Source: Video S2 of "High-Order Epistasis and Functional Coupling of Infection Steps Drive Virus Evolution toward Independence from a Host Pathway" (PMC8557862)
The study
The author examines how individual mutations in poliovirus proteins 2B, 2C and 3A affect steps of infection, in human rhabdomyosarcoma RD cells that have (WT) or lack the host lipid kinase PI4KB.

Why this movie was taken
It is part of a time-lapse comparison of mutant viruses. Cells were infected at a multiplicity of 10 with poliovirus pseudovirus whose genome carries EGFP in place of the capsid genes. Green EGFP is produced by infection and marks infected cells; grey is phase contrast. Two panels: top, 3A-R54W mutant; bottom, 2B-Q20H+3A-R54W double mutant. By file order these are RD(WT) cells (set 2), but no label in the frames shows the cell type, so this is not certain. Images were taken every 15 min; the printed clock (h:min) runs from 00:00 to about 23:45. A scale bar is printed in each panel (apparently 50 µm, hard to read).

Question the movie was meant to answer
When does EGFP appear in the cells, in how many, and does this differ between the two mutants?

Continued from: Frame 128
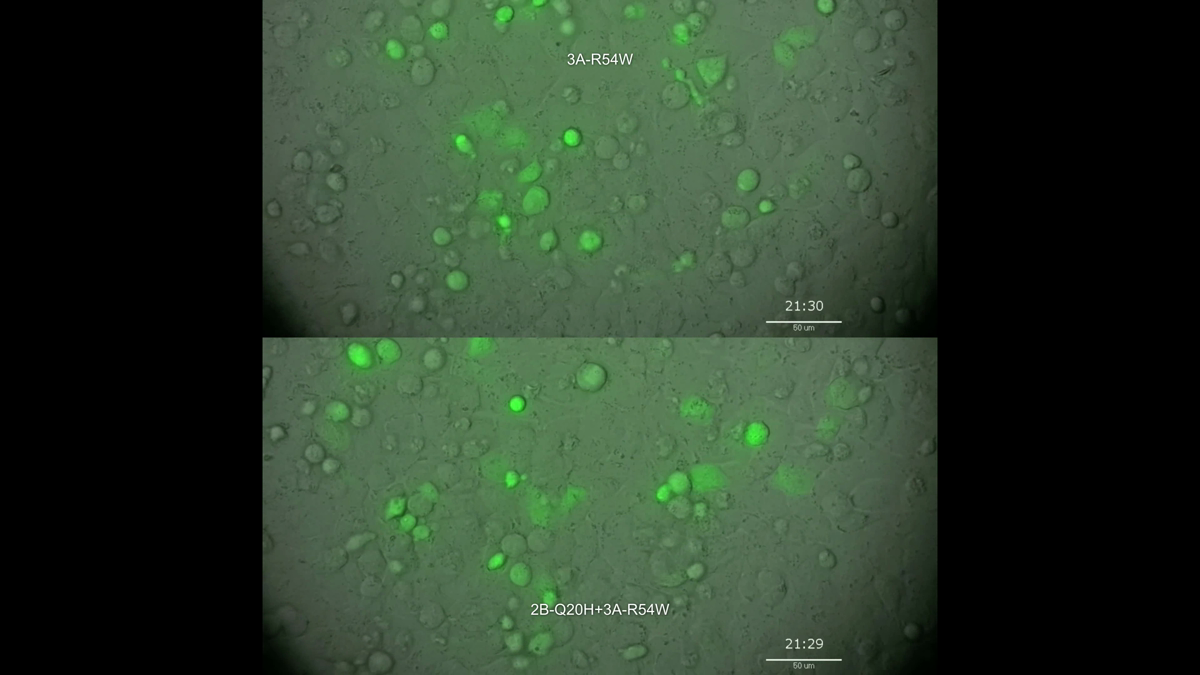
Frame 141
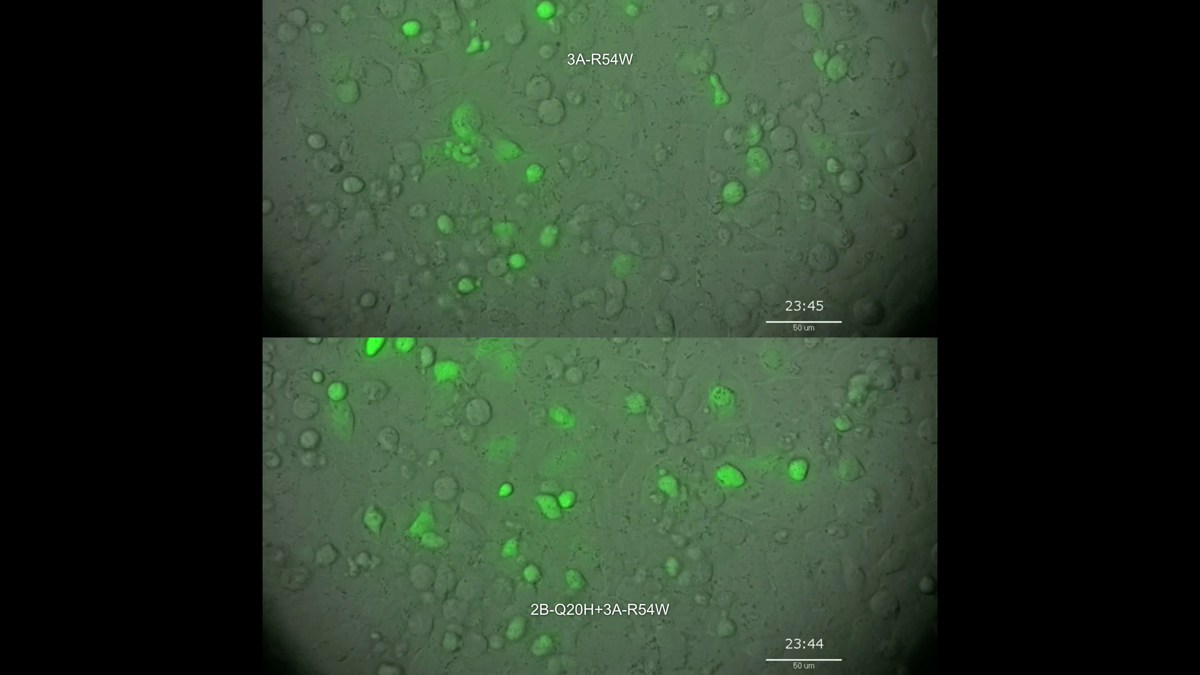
Infection ends still unsynchronised, with some cells contracting while others lose their reporter. By 21:44 the swollen double-mutant sphere is a crumpled, bright body with an EGFP-poor sphere beside it, and from 22:44 the bright body is compact again, with summed EGFP near its level before swelling. Leakage therefore did not cause the dip. The separate pale sphere suggests a shed bleb or an overlapping neighbour. This cell turns granular and dimmer by 23:44.

Recovery does not last with 3A-R54W: the cell that had smoothed its blebs is ragged at 21:45 and nearly empty of EGFP by 22:15, and the other long-lived sphere is ragged at 21:45 and pale by 22:00. A teardrop cell beside spread expressers breaks into EGFP-filled blebs by 22:45, as in apoptosis. The polygonal expresser stays spread until 23:15, then loses most signal.

A flat double-mutant expresser narrows to a spindle and rounds to a bright oval by about 23:14, so detachment can be gradual. The EGFP-positive share falls from about 22 to 16% with 3A-R54W but holds near 22-23% in the double mutant, where late expressers offset losses. Roughly mid-20s (3A-R54W) and about 30 (double mutant) remain positive. EGFP onset near four hours was similar, so these fields show no clear effect of 2B-Q20H.

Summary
Poliovirus RNA is translated directly, and its replication proteins build membrane organelles that copy it. EGFP here replaces the capsid genes, so it reports viral translation, and infection should not spread through new particles. Through three hours the RD sheet stayed dark and cells kept dividing. EGFP appeared at 03:45 to 04:00 with both mutants and rose quickly by six hours, probably as copied RNA fed translation. Recruitment stayed fast until about 10:15 and then slowed.

Flat cells often brightened before they contracted, some within 15 minutes and others over an hour or more, though a few rounded first. From about ten hours infected cells blebbed or fragmented, and from about 12 hours some abruptly lost EGFP, probably through membrane rupture or detachment. Large, pale spheres became common after 15 to 16 hours. The EGFP-positive share of the field peaked near 44% at 13:45 with 3A-R54W and 37% at 14:30-15:00 with the double mutant. It then fell slowly to 16% with 3A-R54W. With the double mutant it dropped to 16% by 18:45 and recovered to about 23%, because flat cells were still gaining EGFP after 19 hours.

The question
The movie answers this partly. EGFP onset was similar, near four hours, in both panels. Approximate counts of the clearer cells, 3A-R54W against double mutant, were 15 against 8-10 (06:00), 25 against 20 (08:00), 40 against low-to-mid 30s (10:15), high 40s against low-to-mid 30s (14:00), 40 against 30 (17:15), and mid-20s against 30 (23:45). Looser thresholds add up to about 15 cells at some times, and later counts underestimate cumulative infection because reporter is lost. The gap was small early and reversed at the end, so I see no clear effect of 2B-Q20H. One field each without replicates cannot exclude a modest effect.

The paper lists this movie as RD(WT) cells. In its companion movie of PI4KB-lacking cells, the same two viruses first show EGFP only at about eight to nine hours, and the double mutant covers about twice the area of 3A-R54W at 16 to 18 hours (roughly 20 against 10% at 18 hours). Loss of PI4KB thus goes with a delay of at least four hours, and any advantage of 2B-Q20H is more apparent there, again from one field each.

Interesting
1. Most cells looked dark at any one time despite a multiplicity of 10, but detection explains part of this. EGFP is almost absent at the side margins of both panels and of the companion movie, while in the middle about 55 to 75% of the area was above background at 14 hours with 3A-R54W and 35 to 70% with the double mutant, depending on threshold and including glow. The fraction never infected is therefore unknown. The spread in onset, from four to beyond 19 hours, is clear. Modelling of single-cell poliovirus traces points to early replication steps as a main source of differences under drug treatment (PMC8100109). Single-cell RNA FISH with even illumination and a dose series would test this.

2. Two cells appeared to balloon around a bright core and then became compact again with their EGFP nearly all retained. The 3A-R54W one lost its reporter about two hours later. A cell that smoothed its blebs also emptied about an hour later, so such recoveries may only postpone death. A pale sphere lay beside each bright core as it re-formed, so bleb shedding or an overlapping dead neighbour is as likely as reversible swelling. Confidence is low at 15-minute sampling. Minute-scale imaging with a membrane marker and an impermeant DNA dye would test it.

3. Infected cells ended differently: some broke into EGFP-filled fragments, others lost signal suddenly. Apoptosis and lytic death may coexist; enterovirus 2B is reported both to permeabilise plasma membranes and to induce apoptosis (PMC4155101). I am fairly sure of the different forms, but not of the pathways. Caspase reporters, impermeant dyes and caspase inhibitors, with mock-infected controls, would separate them.

